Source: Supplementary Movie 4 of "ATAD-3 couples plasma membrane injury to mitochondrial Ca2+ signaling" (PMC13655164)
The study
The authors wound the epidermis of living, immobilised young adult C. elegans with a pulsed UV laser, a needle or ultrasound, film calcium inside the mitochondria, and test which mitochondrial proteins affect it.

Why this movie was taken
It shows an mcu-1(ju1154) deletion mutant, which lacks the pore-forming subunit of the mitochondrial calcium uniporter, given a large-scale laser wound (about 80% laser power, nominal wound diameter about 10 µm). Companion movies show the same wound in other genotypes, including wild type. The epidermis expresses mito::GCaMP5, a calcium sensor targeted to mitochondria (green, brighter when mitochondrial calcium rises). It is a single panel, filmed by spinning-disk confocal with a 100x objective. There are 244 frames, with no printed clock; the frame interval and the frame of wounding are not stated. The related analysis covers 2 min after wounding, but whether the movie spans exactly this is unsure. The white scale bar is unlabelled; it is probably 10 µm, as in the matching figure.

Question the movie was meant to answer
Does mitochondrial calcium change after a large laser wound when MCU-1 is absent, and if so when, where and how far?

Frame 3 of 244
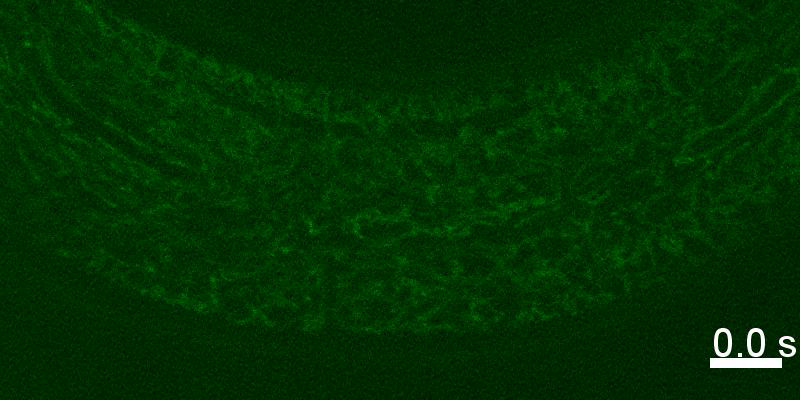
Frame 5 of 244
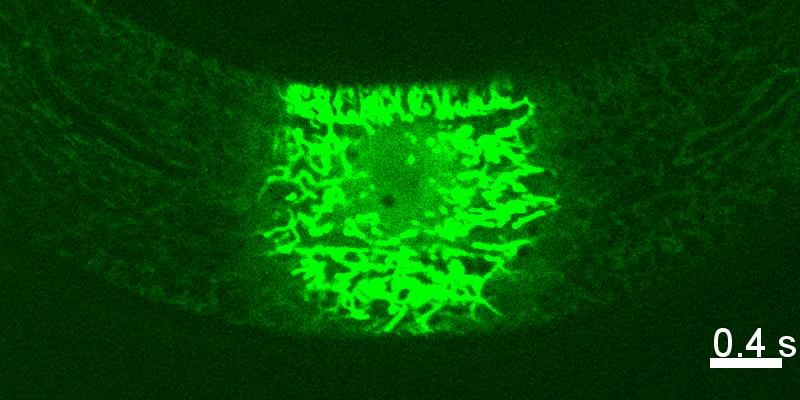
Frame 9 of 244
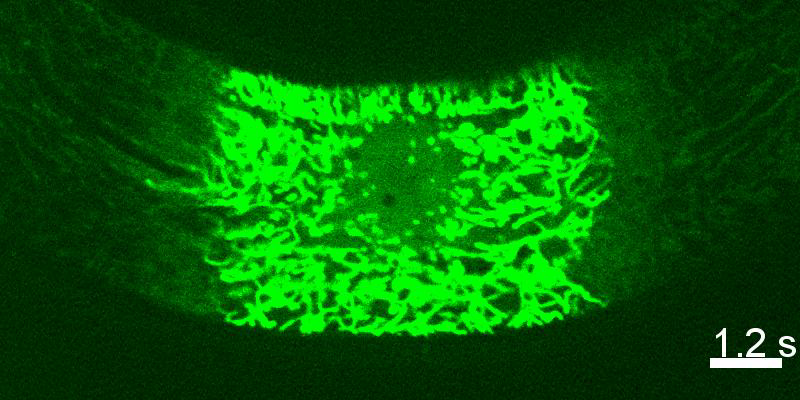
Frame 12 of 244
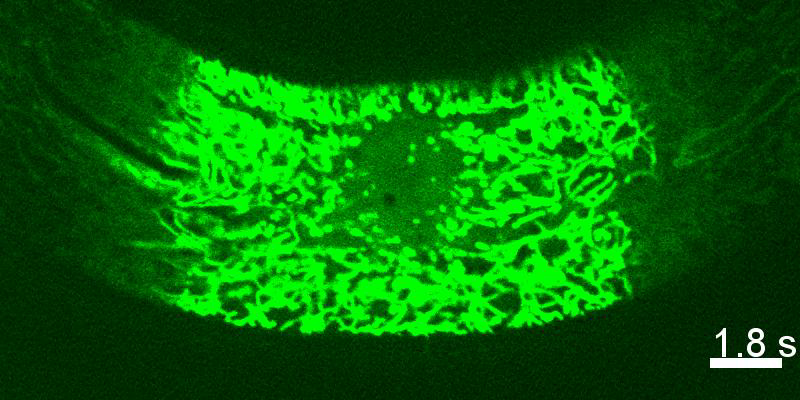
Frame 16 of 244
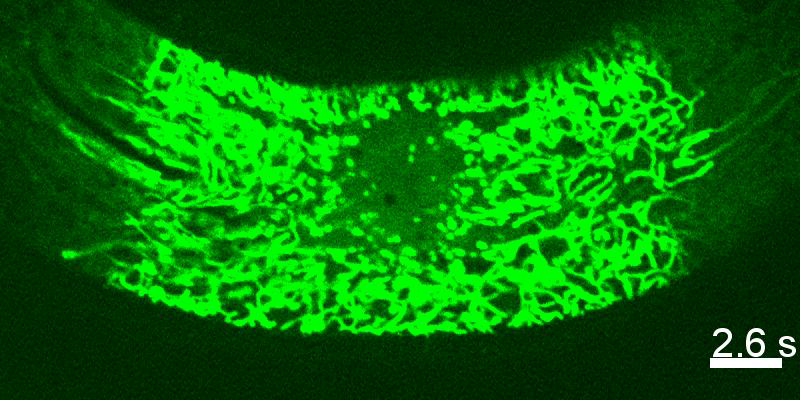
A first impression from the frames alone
Fast, field-wide mitochondrial calcium loading in an animal listed as lacking MCU-1. The frames show dim mitochondria at 0.0 s, saturated tubules around the wound by 0.4 s and nearly the whole field bright by about 8 s, with no quiet interval. MCU-1 is the known pore, and the caption (per the notes) describes delayed uptake in this mutant. Inference: exchange with the wild-type-captioned recording, which the notes describe as delayed like emre-1, is the simplest explanation. If the label is right, a large wound opens a fast MCU-1-independent route (exchanger reversal, leaky inner membrane), or matrix alkalinisation brightens the sensor. Either answer matters for how the dataset is used.

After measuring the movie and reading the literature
Movie labelled mutant shows the wild-type worm
The movie captioned as a worm lacking the mitochondrial calcium pore fills its mitochondria with calcium within seconds of wounding, but the paper's own supplementary figure labels what looks like the same worm as wild type, so this file almost certainly carries the wrong caption.

Three things could not be tested: raw genotype records and main Fig. 1a were unavailable, and the figure match was made by eye because the figure could not be loaded for registration. Everything about Movie 4 rests on one animal.

In that animal, mitochondria load almost at once after a large wound. Tubules round the wound are at display maximum in the first frame after the hit (0.2 s), half of the response is reached by 1.2 s, and the bright front covers the field at 6.4 s. The observation is correct; amplitudes are clipped, so timing and extent are the safer measures.

The caption says mcu-1(ju1154), with delayed uptake. The text says mcu-1 animals show no detectable spread for about 30 s, while wild type shows a wave within seconds. Over the paper's own wild-type window, 1-4 s, I measure 7.30 and 7.55 um/s in Movie 4; the paper gives 7.258 for wild type and 0.7343 for mcu-1. Movie 4 is flat from 5 to 120 s, as wild type is in Supplementary Fig. 1d; Movie 3 rises late, as mcu-1 does.

The deciding evidence is Supplementary Fig. 1c. Its WT row matches Movie 4 in 4 of 4 panels, and about five landmarks in the enlarged 5 s panel, down to individual mitochondria, sit where the movie has them. All three mcu-1 image sets in that figure are slow.

Some results are less tidy. Of three other large-wound movies opened, none repeats the fast wave, because the set holds no second wild-type one. Movie 3 was not recognised in any panel, and it is slower than the text implies: half-maximum at 120 s and almost no front movement at 30-60 s. So I put the wrong caption on Movie 4 at about 97%, and a clean exchange with Movie 3 at about 92%.

What is seen is the fast loading and the match to a panel printed WT. What is inferred is the genotype and how the error arose; calcium rather than pH was not tested here, though the paper's second sensor agrees. The first reader's preferred inference is supported, and a fast MCU-independent route keeps only about 2%.

The biology is ordinary: a wild-type wave this paper reports, and earlier work agrees that mcu-1(ju1154) has reduced uptake. For data reuse it matters, since analysis by caption would assign the fast response to the wrong genotype. I found no correction.

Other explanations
1. Caption right: a fast MCU-independent route in this mutant (about 2%). For: the caption only. Against: same-looking animal printed as WT, WT-like speed and plateau, 3 of 3 mcu-1 image sets slow. Untested: genotype.
2. Movie caption right and the WT row of Supplementary Fig. 1c mislabelled (about 1%). Against: group data in Supplementary Fig. 1d and g, WT images in 1e and the text give WT the fast pattern.
3. Movie 4 is wild type, but Movie 3 is something other than the mcu-1 animal (about 5%). For: Movie 3 is slower than described and not matched to a panel. Against: its few early bright mitochondria and late spread from the wound fit the text.
4. Matrix pH or optics rather than calcium, as sole cause (<5%, independent of the label). For: GCaMP is pH sensitive (established knowledge); keyword passages showed no pH control. Against: a travelling front, and mito::NEMOer gives the same WT/mutant difference.
5. Splice, focus or display change (<1%). Against: smooth front from frame 4 to 35, no duplicates.

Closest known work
PMC13655164 (source, opened): nearest. Same wound and sensor, apparently the same animal; only the genotype printed for the movie differs. Left as new: the caption error alone, no biology.
PMC7044169 (opened in passages): epidermal wounding, states that mcu-1(ju1154) has reduced mitochondrial calcium uptake after wounding, which agrees with a caption error; it studies fragmentation.
PMC7696937 (opened in passages): mcu-1 knockout worms keep a smaller response to carbachol in pharynx, so an MCU-independent route exists there; different tissue and stimulus.
PMC6506686 (abstract only): fly MCU or EMRE loss abolishes fast uptake. PMC10957967 (abstract only): MCU-independent uptake in dystrophic mouse muscle.

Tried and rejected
Splice, repeated frames or shift in frames 3-35: none found. Later wound arrival in Movie 3: a diffuse haze spreads at a similar pace in both movies (columns 138-664 and 138-710 at 1.2 s), though it may include out-of-focus light and is not proof of cytosolic calcium. Movie 3 animal in Supplementary Fig. 1c and e mcu-1 rows: not recognised. The 154-frame step as the source of delayed uptake in Movie 3: rejected as sole cause, since the rise begins before it and continues at 0.0686 dF/F0 per frame after it. Fig. 1a by file name: not in the list.

